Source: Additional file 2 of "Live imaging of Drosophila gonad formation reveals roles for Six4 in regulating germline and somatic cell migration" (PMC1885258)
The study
The authors use time-lapse fluorescence imaging of living Drosophila embryos to follow the cell types that make the embryonic gonad, in wild type and in mutants. These are primordial germ cells, somatic gonadal precursors (SGPs, specified in parasegments 10, 11 and 12) and male-specific SGPs (msSGPs, specified in parasegment 13, ventral to the SGPs).

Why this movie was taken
It is part of the wild-type description of the somatic cells. One male wild-type embryo, stages 12-14, carries nuclear eGFP driven by an enhancer from the third intron of Six4, which labels nuclei of SGPs and msSGPs (shown in grey). Germ cells are not labelled. Single panel; wide-field deconvolution microscopy, 40x objective; each frame is a maximum projection of 26 sections 1 µm apart, one stack every 90 s. No clock or scale bar is visible in the two frames supplied; orientation is not stated. The green strip at the right edge is not explained.

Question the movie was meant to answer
How do the labelled somatic cells and groups of cells behave, in position, arrangement and shape, over this period?

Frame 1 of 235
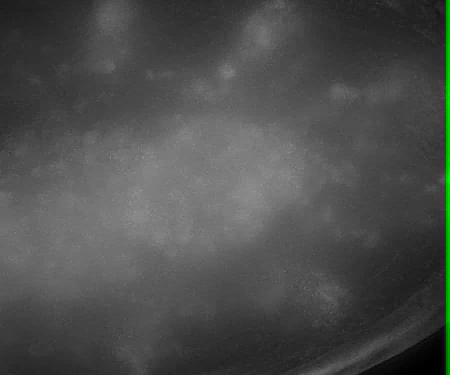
The embryonic gonad of the fly is assembled by mesodermal cells that must find one another and enclose the germ cells. In earlier work, SGPs arise as separate bilateral clusters in parasegments 10-12, merge into one band along each side during stages 11-13, and compact with the germ cells into a round gonad (PMC3530444). msSGPs from parasegment 13 move toward the gonad in both sexes, but only in males do they join its posterior end; in females they die (PMC2148063). Six4 encodes a homeodomain transcription factor needed for SGP development, and its third-intron enhancer here drives eGFP into SGP and msSGP nuclei. Germ cells are present but unlabelled, so their contribution can only be inferred.

At the start, around stage 12, the reporter has not yet marked out a recognisable gonad. A few faint patches and nuclei are spaced along both flanks, beside a broad diffuse glow through the embryo's interior that is probably yolk and gut autofluorescence. Six4 is expressed broadly in the mesoderm at stage 9 and only gradually becomes restricted to SGPs (PMC3530444), so these patches may include muscle or fat-body precursors, and their faintness does not mean the SGPs are absent. I cannot yet assign any patch to SGPs or msSGPs.

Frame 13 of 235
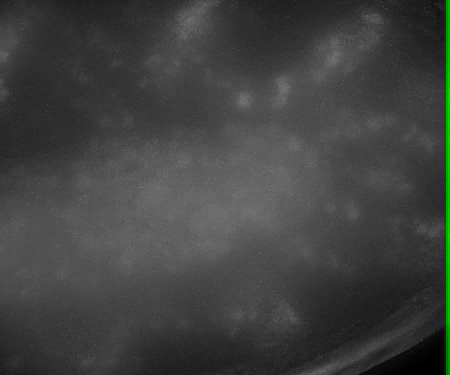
The labelled mesoderm is being carried along by a large tissue movement, most likely germ-band retraction, which folds the extended trunk back around the posterior pole during stage 12. Over about 18 minutes the patches on one flank travel steadily toward the nearby rounded end of the embryo, while those on the opposite flank shift away from it. The embryo's edge stays still, so drift of the whole embryo is unlikely. If this is retraction, that end is posterior and the two flanks are the dorsal and ventral limbs of the band.

The larger patches keep roughly their spacing, and another enters the field behind them, as expected of segmentally repeated groups riding passively in the tissue. Near them, a few compact spots, probably nuclei or small groups of nuclei, become more distinct, helped perhaps by accumulating eGFP and by the fading interior glow. I see no clusters merging, and still cannot tell SGPs from msSGPs or other Six4-positive mesoderm.

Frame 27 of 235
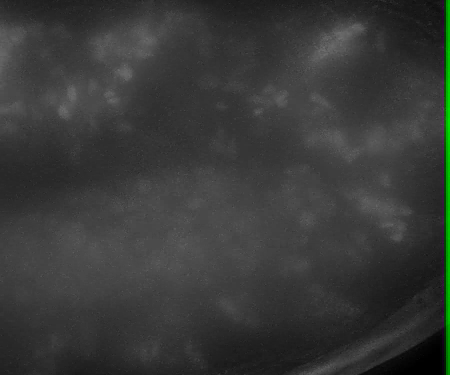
Germ-band retraction is continuing, and the path of the labelled cells now makes it a firmer reading. Over about 21 minutes, groups on the upper flank move steadily to the posterior end, those at the bend curve around it, and those beyond move away along the lower flank. This identifies the upper limb as dorsal and the lower as ventral.

Because the extended germ band is folded back on itself, groups entering later along the dorsal limb come from progressively more posterior segments. The newly arrived group, with several distinct nuclei beneath a diffuse patch, could therefore include parasegment 10-13 cells, though reporter signal and position cannot yet identify them as SGPs or msSGPs.

Two or three separate nuclei further along close up and become an elongated band as they approach the bend. Tissue compression or rotation in the projection could explain this, so I would not call it SGP clusters merging. No gonad is recognisable yet.

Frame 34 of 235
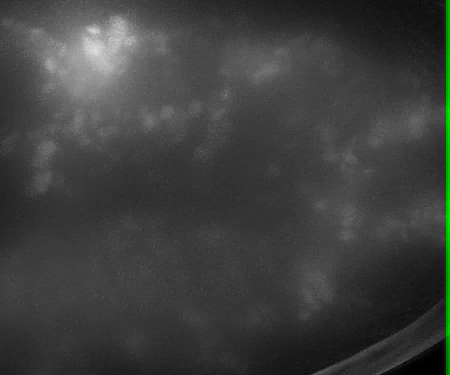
Germ-band retraction is bringing the most strongly labelled mesoderm so far into the posterior trunk. A compact cluster of bright nuclei enters along the dorsal limb and moves steadily toward the bend, one group behind a diffuse patch whose inner edge is lined by a loose row of nuclei. Past the bend, the leading groups have turned onto the ventral flank and started anteriorly, so most of the displacement is still carriage by the tissue.

Several groups ahead of the bright cluster share one plan: nuclei nearer the interior, with a diffuse patch or streak toward the surface, as expected of repeated segments. Because segments on the dorsal limb are inverted, the surface side is their ventral side. If the interior nuclei are SGPs, msSGPs should lie ventrally in the first segment behind the last SGP cluster, and the patch just ahead of the bright cluster could fit as well as the cluster itself. Strong signal does not decide this, because the Six4 promoter is not exclusive to the gonad (PMC3530444).

The last step is abrupt: the embryo's edge shifts and the bright cluster advances about four times its usual step. The stage was probably moved and a few minutes lost, so I would not read the newly visible column of nuclei as sudden migration.

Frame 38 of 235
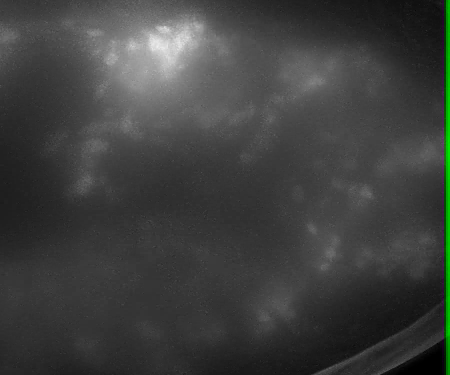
Germ-band retraction is still carrying the labelled mesoderm, now smoothly. Over about 6 minutes the brightest cluster and its neighbours advance along the dorsal limb, groups at the bend swing ventrally, and the leading group moves anteriorly along the ventral flank. The embryo's edge stays put, so this is tissue movement, and the steady pace supports reading the earlier jump as an acquisition effect.

The tissue also shears as it travels. The bright cluster, near the surface, moves about half as far again as the deeper column of nuclei behind it, and the column's upper end gains slightly on its lower end, tilting it. Cells on the outside of a turning band have a longer path, so deformation at the bend explains this without active migration.

From the bend onto the ventral flank, three successive groups of nuclei are now distinct, still separated by dim gaps. Their order along the band makes them candidates for neighbouring SGP clusters, though their parasegments cannot be counted here. The looser row beneath the bright cluster blurs into a faint band rather than joining it; those cells have probably left the sharp focal range. No gonad has coalesced.

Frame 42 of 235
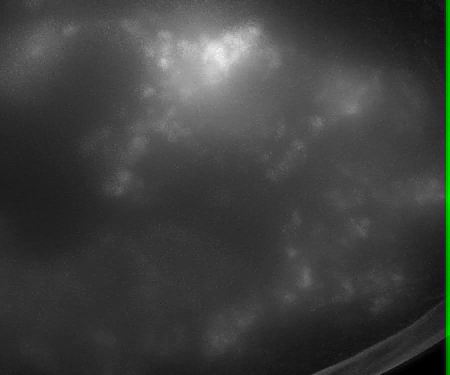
Germ-band retraction continues at a steady pace, and the labelled mesoderm turns the posterior bend almost as a rotating sheet. Over about 6 minutes the brightest cluster travels posteriorly and starts to dip ventrally, groups at the bend move ventrally, and those past it head anteriorly along the ventral flank. The embryo's edge stays fixed.

On the ventral flank, the leading groups begin to link. A few nuclei now occupy the dim gap between the first and second groups, so the two read as one broken line. If these are SGP clusters, this is an early sign of their merging, but the group centres have hardly drawn closer; cells spreading into the gap, or nuclei rising into focus, explain it better than whole clusters moving together.

The shear described earlier also continues. The column behind the bright cluster leans into an oblique, loose chain reaching from the cluster's trailing side toward the interior. Its nuclei remain separate and barely close on the cluster, so tissue strain explains it better than active convergence. The cluster keeps its compact form, suggesting its cells are held together during transport. A diffuse patch follows along the dorsal limb, from still more posterior tissue if it belongs to the band; its cell type is unclear.

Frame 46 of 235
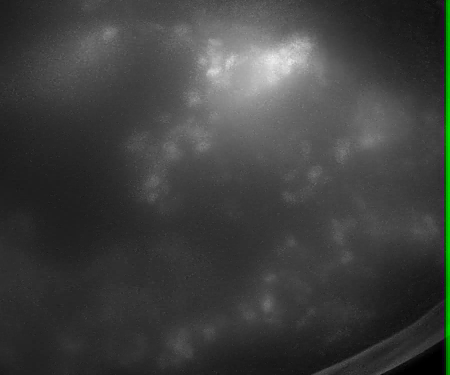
Germ-band retraction keeps carrying the labelled mesoderm around the bend. Over about 6 minutes the bright cluster moves posteriorly and slightly ventrally, nuclei at the bend move mainly ventrally, and those past it continue anteriorly along the ventral flank. The diffuse patch behind the cluster advances almost as fast, so it too probably lies in the band.

The candidate SGP groups now form a nearly continuous file of nuclei from the bend along the ventral flank, and the gap between the first two is bridged. Their overall length is still about the same, so they have joined end to end without yet compacting. The diffuse patch ahead of the bright cluster follows this file around the bend, where msSGPs would be expected if the file is made of parasegment 10-12 SGPs.

The near-surface nuclei still outpace the deep end of the oblique chain, lengthening it without drawing its cells into the bright cluster. Several nuclei at the cluster's trailing edge become distinct, with a dimmer zone between them and its bright core. Their spacing changes little, so accumulating eGFP or changing depth is likelier than cells leaving. Both cluster and chain trail the file by more than one group, so they probably belong to more posterior tissue than the gonad. No gonad has coalesced.

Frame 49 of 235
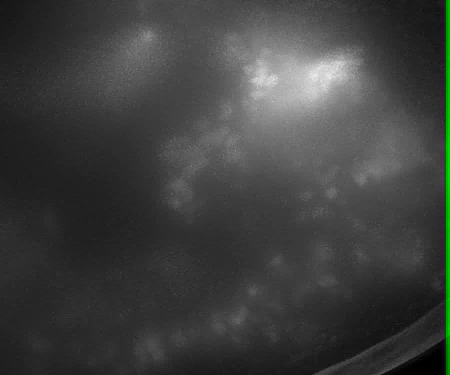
Germ-band retraction continues to carry the labelled mesoderm through the posterior bend. Over about 4.5 minutes the bright cluster and its trailing nuclei move posteriorly and slightly ventrally by almost the same amount. Nuclei at the bend swing mainly ventrally, while those beyond it move anteriorly along the ventral flank.

The cluster and trailing nuclei keep their separation, so they behave as parts of one transported tissue. Within the trailing group, a neighbouring pair turns in the same sense as the band and draws slightly closer. Tissue rotation and foreshortening can explain this, though local cell packing is possible.

The oblique chain lags further, and the gap between its near end and the trailing nuclei widens. This strengthens the case for shear over recruitment of chain cells into the cluster. The chain's nuclei also blur together, probably through a change in depth, so this is not evidence of coalescence. SGP and msSGP identities remain unresolved.

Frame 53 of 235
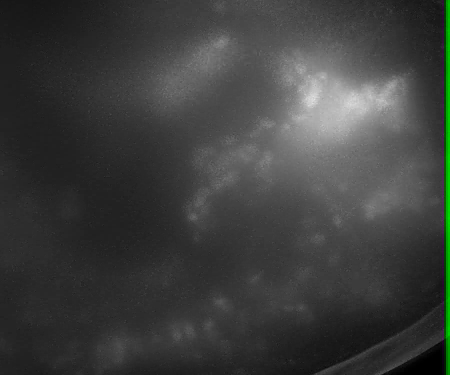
Germ-band retraction continues to carry the labelled mesoderm around the bend, and the bright cluster is now being reshaped on the way. Over about 6 minutes its leading tip moves posteriorly and ventrally faster than its trailing side, so the compact mass lengthens into a lobed group. The trailing nuclei keep pace and the gap to the cluster's core narrows slightly, while that group draws out and turns. Bending of the tissue probably explains most of this; nothing yet shows cells pulling themselves together.

The oblique chain stretches further because its deep end lags. Its nuclei separate again, confirming that their earlier blurring was not coalescence. A few faint nuclei now occupy the gap near the cluster, so the chain may be continuous with it, and the widening gap noted earlier need not have been empty. They appear in place, more consistent with a depth change or eGFP accumulation than with migration. On the ventral flank, a row of separate nuclei continues anteriorly; no gonad has formed.

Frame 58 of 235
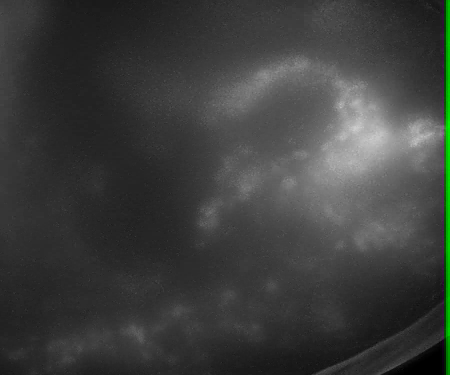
Germ-band retraction continues to carry the bright cluster into the bend, and strain along the band now parts its leading lobe from the rest. Over about 7.5 minutes the lobe reaches the posterior edge of the field and shortens into a compact knot of nuclei, while a dimmer zone opens between it and the diffuse core. The trailing nuclei travel posteriorly and ventrally too, so this is uneven transport; neither cells dispersing nor msSGP recruitment is established.

The oblique chain behaves differently from before: its near end swings ventrally and posteriorly around a slow deep end, but its length barely changes. Rotation now dominates over stretching, and no chain cells join the cluster.

Behind the trailing nuclei, the diffuse dorsal patch moves up and becomes part of a nearly continuous arch around an unlabelled region. This probably traces the curved end of the band, although a change in focus midway may have revealed its connecting segment. Cell identities remain unresolved, and no gonad has formed.

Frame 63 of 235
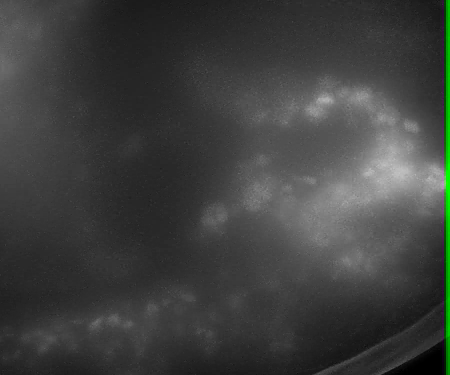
Germ-band retraction continues to carry the labelled mesoderm around the bend, and the diffuse dorsal arch now resolves into cells. Over about 7.5 minutes it moves posteriorly and ventrally, while a curved series of separate nuclei sharpens within it. This makes the arch a labelled tissue rather than autofluorescence. The nuclei emerge gradually along its length, so rising eGFP or changing depth is likelier than cells migrating in. The unlabelled region they curve around could be hindgut, but that is a guess.

The bright core moves posteriorly and ventrally, while its leading lobe turns mainly ventrally. The dim zone between them narrows, so their earlier parting was not a lasting separation; the field edge now cuts off the lobe.

The oblique chain keeps rotating: its near end swings ventrally around an almost stationary deep end, still without joining the cluster. Ventral-flank nuclei continue anteriorly as a loose row, and some draw slightly closer. Tissue compression could explain this; SGP identity remains unproven, and no gonad has coalesced.

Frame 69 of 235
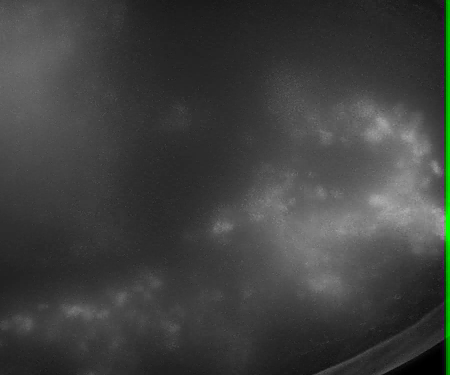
Germ-band retraction continues at a steady pace, and the labelled arch tightens as it turns the posterior bend. Over about 9 minutes its trailing bright pair of nuclei moves mainly posteriorly, while the foremost nucleus curves mainly ventrally and is overtaken in part, so the series shortens. The pair also draws together until its nuclei almost overlap. Cells packing together could produce this, but so could compression on a tight curve or foreshortening as the tissue turns, so active clustering is not shown.

The diffuse core moves ventrally and dims while a few nuclei on its inner edge sharpen, most likely a change of depth rather than loss of the reporter. The oblique chain barely moves, lagging behind the band.

Past the bend, a diffuse group moves anteriorly and ventrally. The ventral-flank row advances anteriorly and slightly inward, and it shortens by roughly a tenth while its nuclei crowd together. Its front has slowed more than its rear, so cells pile up along its length; SGPs packing together or tissue compressing as retraction slows could both do this. A faint interior patch travels posteriorly but dorsally, so it probably belongs to another tissue or depth. No gonad has coalesced.

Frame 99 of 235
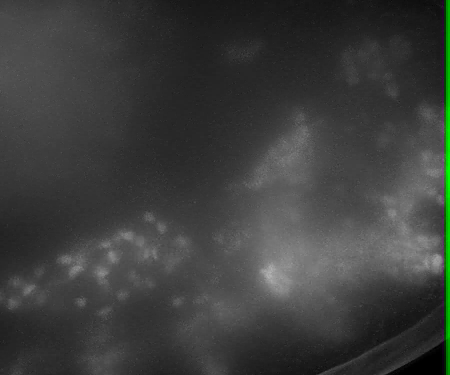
Germ-band retraction appears to be slowing near the ventral-flank cells, and over about 45 minutes these cells become the best candidate for the forming SGP band. Their loose row becomes a crowded, elongated band several nuclei deep. It moves little further anteriorly, then shifts dorsally, toward the interior. Its nuclei sharpen as they appear, so rising eGFP or changing depth probably adds to local packing. They remain separate, and the band has not rounded up into a gonad.

Behind the band, the diffuse group moves anteriorly, slows, then shifts dorsally with the band as a compact bright cluster. Its posterior, slightly ventral position suits msSGPs, and followed back through retraction it is the patch that travelled just ahead of the bright dorsal-limb cluster. The gap to the band narrows, but transport and newly visible nuclei could explain that without active migration. The former bright cluster itself stays further posterior, well behind the gonad.

The oblique chain and the signal around it gather into a wedge that rises dorsally, away from the band, so its cells are unlikely to be SGPs; gut-associated mesoderm is a guess. The dorsal arch parts: its trailing nuclei move dorsally and posteriorly while the brighter portion rounds the bend. The interior patch rises dorsally too, so these cells probably belong to different tissues.

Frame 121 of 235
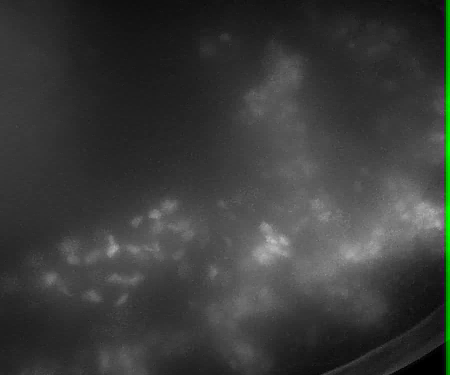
Germ-band transport along the ventral flank has largely given way to local rearrangement, and the presumed SGP band is beginning to shorten. Over about 33 minutes its anterior nuclei move posteriorly while its posterior end shifts only a little, mostly dorsally. The shortening is modest, and loss of faint anterior nuclei could exaggerate it.

Within the band, round, scattered nuclei become elongated and curved, lining dark spaces. The SGPs are probably wrapping around unlabelled germ cells, because ensheathment stretches somatic cells in the known gonad, though tilt or overlap in the projection could contribute.

The candidate msSGP cluster moves mainly dorsally, which brings it level with the band, and it loosens into several distinct nuclei. The gap to the band barely narrows, and the lone nucleus within it stays there, so joining is not shown.

More posteriorly, the arch's bright portion moves dorsally and its diffuse extension becomes an oblique band. The interior patch keeps rising and fading, so it is probably a separate tissue. No round gonad has formed.

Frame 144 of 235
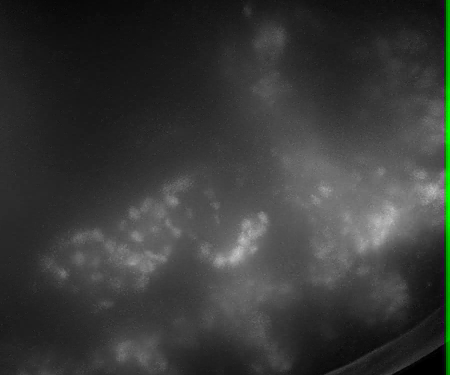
The candidate msSGPs now appear to move toward the SGP band, the best evidence so far for their identity. Over about 34 minutes their cluster first stays compact, then stretches into a crescent. Its leading end advances anteriorly and ventrally farther than its trailing end, then hooks toward the band. This unequal advance fits cells actively extending toward the gonad better than simple carriage, though tissue strain or newly focused nuclei could contribute.

The gap narrows markedly, and a faint string of nuclei appears beside the band's posterior dorsal tip. Together with the crescent they edge a dark space, perhaps occupied by unlabelled germ cells. Contact is close but fusion is not shown.

The SGP band shortens only slightly. Its nuclei become more crowded and repeatedly change their curved arrangement around dark gaps, consistent with continuing germ-cell ensheathment; its posterior end also tilts dorsally. It has not rounded up.

The posterior arch's bright streak broadens and moves dorsally and posteriorly, away from the gonad, so it is probably another Six4-positive tissue.

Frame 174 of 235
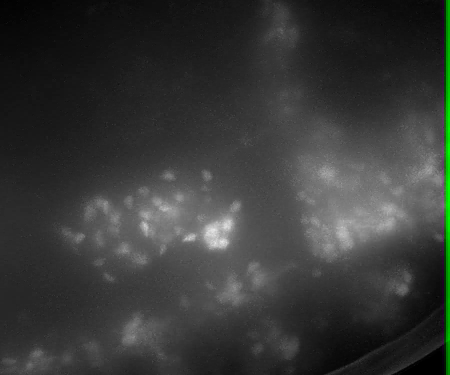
The candidate msSGPs are drawing together and closing on the posterior end of the SGP band. Over about 45 minutes their crescent first folds into a dense mass as its trailing end catches up. The core then creeps anteriorly more slowly, while one leading nucleus separates and nearly bridges the gap. The posterior labelled tissue stays behind and the space there widens, so uniform carriage explains this poorly. Adhesion among msSGPs plus migration or pulling toward the gonad is likelier. They still form a distinct bright group at its posterior end; joining has probably begun, but mixing with SGPs is not shown.

The SGP band shortens mainly because its anterior end moves posteriorly and dorsally, making its axis less oblique. Its nuclei now appear as separate arcs around dark spaces, consistent with cells surrounding unlabelled germ cells, though depth contributes. The faint string at its dorsal posterior corner brightens, then shrinks to a small spot while staying beside the band. The gonad is compacting but not yet round.

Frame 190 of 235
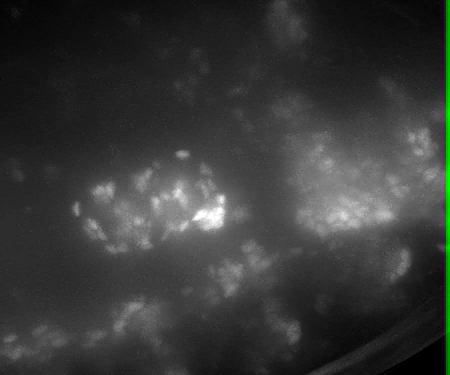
The SGPs and msSGPs are now organising into one gonad with a nearly continuous outline. Over about 24 minutes SGP nuclei along the ventral and anterior margins become flattened and line up end to end around a dimmer interior. The first frame of this interval brings a sudden shift of the whole field and a different set of nuclei into focus, but the lining-up continues smoothly for many frames afterwards, so it is not just refocusing. Nuclei stretched along the surface suggest somatic cells enclosing unlabelled germ cells, though germ-cell contact cannot be seen.

After that jump the gonad shortens by less than a tenth, mostly from its posterior end; the larger withdrawal of its anterior end falls in the jump and cannot be counted as compaction. Neighbouring groups rise dorsally about half as far as the gonad does, so part of its dorsal shift is shared tissue movement.

The msSGP mass changes from a compact block to a wedge, its narrow end meeting the ventral SGP row. The earlier gap is closed in projection, supporting joining, yet the bright cells stay together at the posterior end without visible mixing. Late in the interval a small labelled body projects from the mass's posterior edge and then dims; it could be a cell leaving or one passing behind it. An arc of elongated nuclei now marks the posterior dorsal border. The gonad is still oval.

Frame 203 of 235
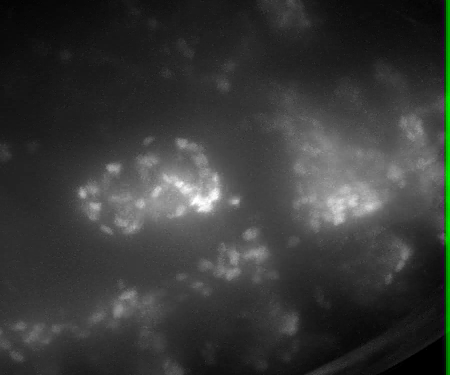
The msSGPs are being incorporated into the posterior end of the gonad, and their dense wedge opens out as they take up the curve of its border. Over about 20 minutes, their mass becomes a bright branched group continuous with the dorsal posterior arc, which now looks like part of a rounded posterior cap. Another branch meets nuclei running obliquely into the gonad.

Midway, these inner nuclei and the msSGPs encircle a dark space about the size expected of one germ cell, before the ventral side of the ring becomes less distinct. This fits somatic cells wrapping a germ cell while shifting around it, though a maximum projection can stack nuclei from different depths. Close association is clear, but SGP–msSGP mixing remains unproven.

The gonad shortens slightly from both ends and stays oval. Its ventral margin rises more than neighbouring groups do, so compaction probably adds to shared tissue movement. The spot behind it drifts ventrally, is lost, and a spot reappears; its identity is uncertain.

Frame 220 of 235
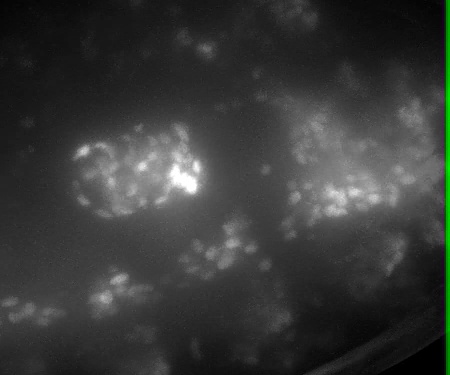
The gonad is still compacting, and its msSGPs are gathering back into a dense posterior cluster. Over about 25 minutes the thin posterior arc first stays continuous, then breaks into separate nuclei. The brightest cells pack into a knot at the ventral posterior corner, with a looser string of nuclei extending dorsally. Adhesion among msSGPs would keep them together like this, but overlap in depth also adds brightness, and mixing with SGPs is still not evident. The dark space I read as a single enclosed germ cell fills with nuclei, so that ring was transient or a projection effect.

Along the anterior and dorsal margins, SGP nuclei line up and several flatten, while others remain scattered within. This fits somatic cells both covering the gonad and reaching between unlabelled germ cells.

The gonad shortens by about a tenth, as its posterior end moves anteriorly more than its anterior end does, giving a blunter, still oval shape. Ventral groups also shift dorsally, about half as far as the gonad.

The small labelled body behind the gonad lingers beside its posterior border, then over the last 12 minutes or so crosses the dark gap posteriorly and is left about half a gonad length behind. A shared drift cannot do this, because the gonad moves the other way. It is probably a single motile cell; it could be a posterior cell that failed to stay, as some do in a female embryo from the same study, or an unrelated migrating cell.

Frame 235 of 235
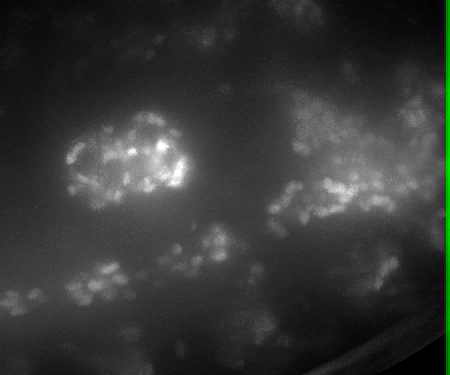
The msSGPs are being moulded into the posterior cap of the gonad. Over about 22 minutes their dense ventral corner knot first extends inward, then flattens, and its brightest nuclei end as a narrow strip curved along the posterior border. Cells spreading over the gonad's surface under adhesion and tension would produce this, though depth contributes. The brightest nuclei still stay posterior; one bright inner nucleus could be either cell type, so mixing remains unproven.

Around the anterior and posterior dorsal margins, elongated nuclei follow the curved outline. Inside, SGP nuclei briefly line up as a row along the gonad's length and then break into separate spots beside dark spaces, suggesting ensheathment of the unlabelled germ cells is still being adjusted.

Compaction has almost stopped in projection: the gonad shortens by only about a twentieth and keeps its proportions, about one and a half times as long as wide. The ventral groups move anteriorly almost as far as it does, so most of its displacement is shared. The lone nucleus behind the gonad does not return; it appears to end against the posterior labelled tissue about 10 minutes into the interval. Separate groups have become one compact somatic structure with a distinct posterior end, but it finishes oval rather than fully round.

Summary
The gonad's somatic cells are carried into place by germ-band retraction, then rearrange locally into one organ. Times assume 90 s per frame; the record jumps near 50 min, where a few minutes are probably missing, and again near 260 min, where field and focus shift.

From 0 to about 100 min, labelled mesoderm travels posteriorly along the dorsal limb, around the bend and anteriorly along the ventral flank. During this transport, by about 70 min, three successive groups that become the likely SGP band link end to end into one file; from about 85 to 105 min the file shortens by roughly a fifth. By about 147 min transport has slowed, and the likely SGPs form a crowded, elongated band with a compact group of likely msSGPs behind it. Between about 180 and 215 min, the msSGPs stretch into a crescent that hooks toward the band, while SGP nuclei form arcs around dark spaces, probably unlabelled germ cells. From about 260 to 285 min the msSGPs, already condensed, meet the band's posterior end. By 351 min the band, nearly 2.4 times as long as wide at 147 min, is an oval gonad about 1.5 times as long as wide, with flattened nuclei along its margin and the brightest cells capping its posterior end. Adhesion and migration probably drive this, but neither was measured.

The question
The movie answers most of the question. Separate groups become one file while still being carried (frames 34-50), a long, loose band becomes a compact oval, and a separate posterior group closes on it and becomes part of its posterior end (frames 99, 144, 174, 190 and 235). The posterior group changes from compact mass to crescent, wedge and curved cap, mostly without visible mixing. Tracked back, it is the patch just ahead of the brightest dorsal-limb cluster; that cluster ends in tissue posterior to the gonad.

Which parasegment each early group comes from is not resolved, and bridging nuclei could partly be nuclei rising into focus. SGP and msSGP identities rest on position and later behaviour. Nuclear label in a projection cannot show cell outlines, germ-cell contact or true three-dimensional mixing. In the study's Hmgcr mutant, where germ cells do not associate, SGPs still compact, into a denser ball with few dark spaces, which supports reading the dark spaces here as germ cells.

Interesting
1. The msSGPs stretch toward the SGP band before condensing (frames 129-174). Leading cells may respond to a cue or pull followers. The shape change is clear, but active guidance is only moderately likely. In the study's female movie a bright posterior cluster also approaches the gonad, and earlier work found that these cells approach in both sexes but join only in males (PMC2148063), so the approach itself may not be male-specific. Membrane-labelled msSGPs could be tracked for protrusions, with laser ablation of leading cells or of the nearby SGPs.

2. The brightest cells stay posterior after joining (frames 190-235), while one small labelled body leaves the posterior border and crosses to the posterior tissue (frames 212-229). Differential adhesion could keep msSGPs sorted from SGPs and let weakly held cells escape. The persistent pattern is fairly certain, but brightness does not prove identity, and the departing cell could be unrelated. Photoconverting the posterior group, staining for Sox100B (an msSGP marker; PMC2148063) and altering cadherin levels would test this.

3. Separate, roughly evenly spaced groups of Six4-reporter nuclei lie ventral to the gonad at the end (frame 235). They could be segmentally repeated mesoderm: a Six4 driver is also active in fat body and somatic muscle (PMC3530444). Their presence is clear, but their identity is a guess. Co-staining for lineage markers and endogenous Six4 would distinguish these.

